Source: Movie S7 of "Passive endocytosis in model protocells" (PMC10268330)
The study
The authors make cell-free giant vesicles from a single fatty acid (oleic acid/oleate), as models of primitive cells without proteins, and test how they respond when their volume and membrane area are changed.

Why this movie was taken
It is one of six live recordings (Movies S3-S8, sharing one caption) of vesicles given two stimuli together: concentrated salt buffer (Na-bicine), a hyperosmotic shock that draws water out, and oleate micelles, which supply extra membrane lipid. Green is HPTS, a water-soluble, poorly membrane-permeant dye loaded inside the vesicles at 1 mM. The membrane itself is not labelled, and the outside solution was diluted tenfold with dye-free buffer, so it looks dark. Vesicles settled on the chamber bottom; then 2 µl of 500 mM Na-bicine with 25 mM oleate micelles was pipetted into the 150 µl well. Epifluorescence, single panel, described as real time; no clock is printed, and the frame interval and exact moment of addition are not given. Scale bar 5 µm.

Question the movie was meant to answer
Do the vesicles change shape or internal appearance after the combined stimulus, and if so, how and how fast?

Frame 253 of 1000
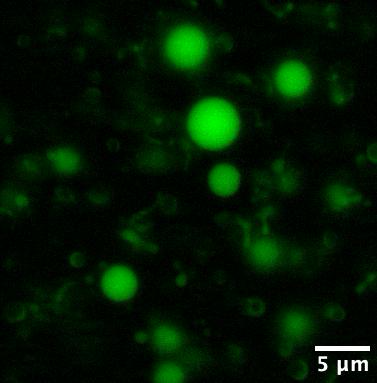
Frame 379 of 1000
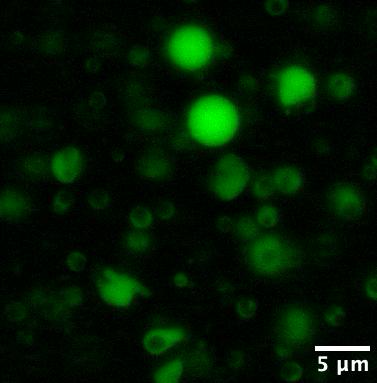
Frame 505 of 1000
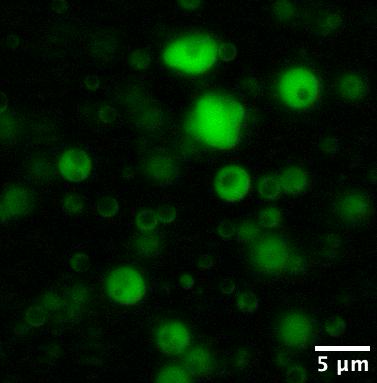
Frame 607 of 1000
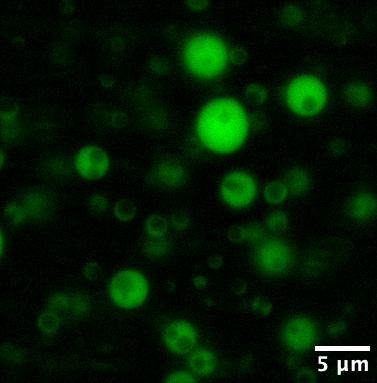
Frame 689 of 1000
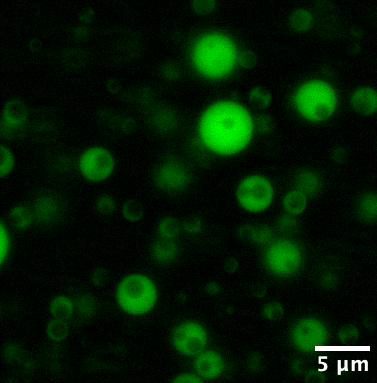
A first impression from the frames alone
Each vesicle widens at the time of its own infolding, not together with the others. The notes suggest that water returned after a salt plume passed. A plume should act on all vesicles at about the same time. Here the widening is staggered. The vesicle below the largest regains roughly its starting width between about 371 and 400. The upper-right vesicle widens between about 400 and 540, and the largest between about 514 and 607. In each case the widening coincides with rounding up around a pocket. This points to something tied to the shape change itself, such as engulfed outside solution in unresolved pockets, transient pores that let small solutes and water in while most HPTS stays, or rapid membrane growth. An oblate sphere settled on the glass would also look wider and dimmer per area from below with no volume gain, and the notes did not consider that possibility for the final round forms.

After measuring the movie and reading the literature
Infolding vesicles widen at their own moments
After a salt-and-soap shock, 49 of 55 tracked fatty-acid vesicles widened as each one dimmed and folded inward, at its own moment and (clearly in one movie) later for larger vesicles, probably because a slack vesicle flattens or unfolds before rounding up.

Two tests this reading needs are missing: vesicle height was never imaged, and timing was not fitted to size and position together.

The first reader asked whether vesicles hit by salt plus oleate micelles widen together, as returning water would make them, or each with its own infolding. The pixels say each with its own.

In Movie S7 the vesicle under the largest shrinks from 33 to 29 px, throws out arms, and reaches 35.5 px at frame 373. The upper-right one peaks at 425 and the largest at 527. The second largest widens only weakly. Aligned to each vesicle's dimmest frame, width reaches 1.18 times its earlier value, while other vesicles at those frames stay at 0.98.

Counting all event vesicles, 49 of 55 widened: 7 of 7 in S7 (one mis-timed), 25 of 25 in S8, 16 of 19 in S4, but 1 of 4 in S3. S6 was not event-aligned. Larger vesicles go later in S8 (rank correlation 0.90, 25 vesicles); S7 agrees on six, S4 is weak (0.48), and S3 does not agree (-0.40, four vesicles).

What widens them? Mean brightness drops 22-31% while median summed dye stays at 0.97-1.08, so the dye seems spread rather than lost. The widening partly reverses within 100-140 frames: 1.18 to about 1.10 in S7, 1.19 to 1.08 in S8, 1.14 to 1.02 in S4. The largest vesicle widens in about 40 frames after shrinking for about 400. Pockets judged by eye hold about 6% of volume or less. The simplest account is one the first reader raised for the final round forms: a slack vesicle flattens or unfolds, looks broader and dimmer from below, then rounds up. This is inferred. Wide-field light cannot tell swelling from flattening, and summed dye later rises 9-18%, which I cannot explain. The residual widening of 2-10% is open; slow water return is plausible, since other vesicles in S4 also drift wider by about 5%.

The source paper already describes the oblate-stomatocyte-sphere route, and its simulations show wide discs and cups. I found no width curve and no statement that small vesicles go first. Flattening on deflation is known in lipid vesicles, and the same shape series is cited for decanoic acid vesicles.

The observation stands. The interpretation is partly right: the jump goes with shape change, and nothing here requires pores, hidden pockets or rapid growth, though none is excluded. What may be new is the order by size, strong in one movie and still confounded with position.

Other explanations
1) Common water return as the plume mixes: does not explain the jump, since other vesicles stay at 0.98-1.00; may explain slow later drift. In S4 other vesicles drift to 1.055 and the 2 no-event vesicles to 1.06, which supports a common slow part. Mixed stimulus is only about 6.6 mM extra Na-bicine (2 µl of 500 mM into 150 µl). Jump about 5%; slow part about 40%. 2) Engulfed outside solution: pocket sizes judged by eye (B about 14 of 35 px, about 6% of volume; A about 8 of 50, under 1%) against about 75% more volume for B if a sphere; unresolved pockets not excluded. About 5%. 3) Transient pores admitting solute and water: HPTS is not visibly lost, but small-solute entry was not measured. About 5%. 4) Membrane growth burst: may supply area; the SI cites 40% area in 50 s. About 5% as the trigger. 5) Focus or threshold artefact: event frames were chosen by dimming, and defocus also dims and widens; neighbours do not change and angular shapes and pockets are seen directly. About 5-10%. 6) For timing only, plume position instead of size: not tested, so it stands as a rival to the size order.

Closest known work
Nearest: PMC10268330 (source, opened): same vesicles, same oblate-stomatocyte route. Left as new: single-vesicle width and dimming curves, and event time rising with size in S8. PMC12550850 (opened, passages): deflated phospholipid vesicles on a supported bilayer flatten to discs, free ones become stomatocytes; same principle, but adhered, stepwise, confocal, and no event timing by size in those passages. PMC9224789 (opened, passages): review citing prolate-oblate-stomatocyte-sphere in decanoic acid vesicles after NaOH microinjection; different stimulus. PMC5007325 (opened, passages): polymersomes deflate to discs or stomatocytes and some shapes reinflate, over days. PMC8785185 and PMC10859933 (search abstracts only, not opened): abrupt osmotic shape change; internal remodelling under osmotic cycling.

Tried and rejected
First tracking lost B onto its neighbour A; redone with a radius limit. First multi-movie run returned nothing; repeated one movie at a time. Track filters kept 8 of 9 (S7), 28 of 45 (S8), 24 of 40 (S4), 11 of 40 (S3); vesicles that merge, deform for long or end more than 1.35x wide are dropped, which may bias the residual low. 'Peak' ratios pick a maximum and so lean upward; the aligned medians at the event frame do not pick width. No-event vesicles were too few as controls (S7 1, which is D and does deform; S8 1; S4 2; S3 5), so other vesicles away from their own events were used. In S8 width before the event was 0.985 of start and later 1.04, so 'regains starting width' does not hold there. Not run: event time fitted to size and position together; event alignment in S6; z-height (no data).

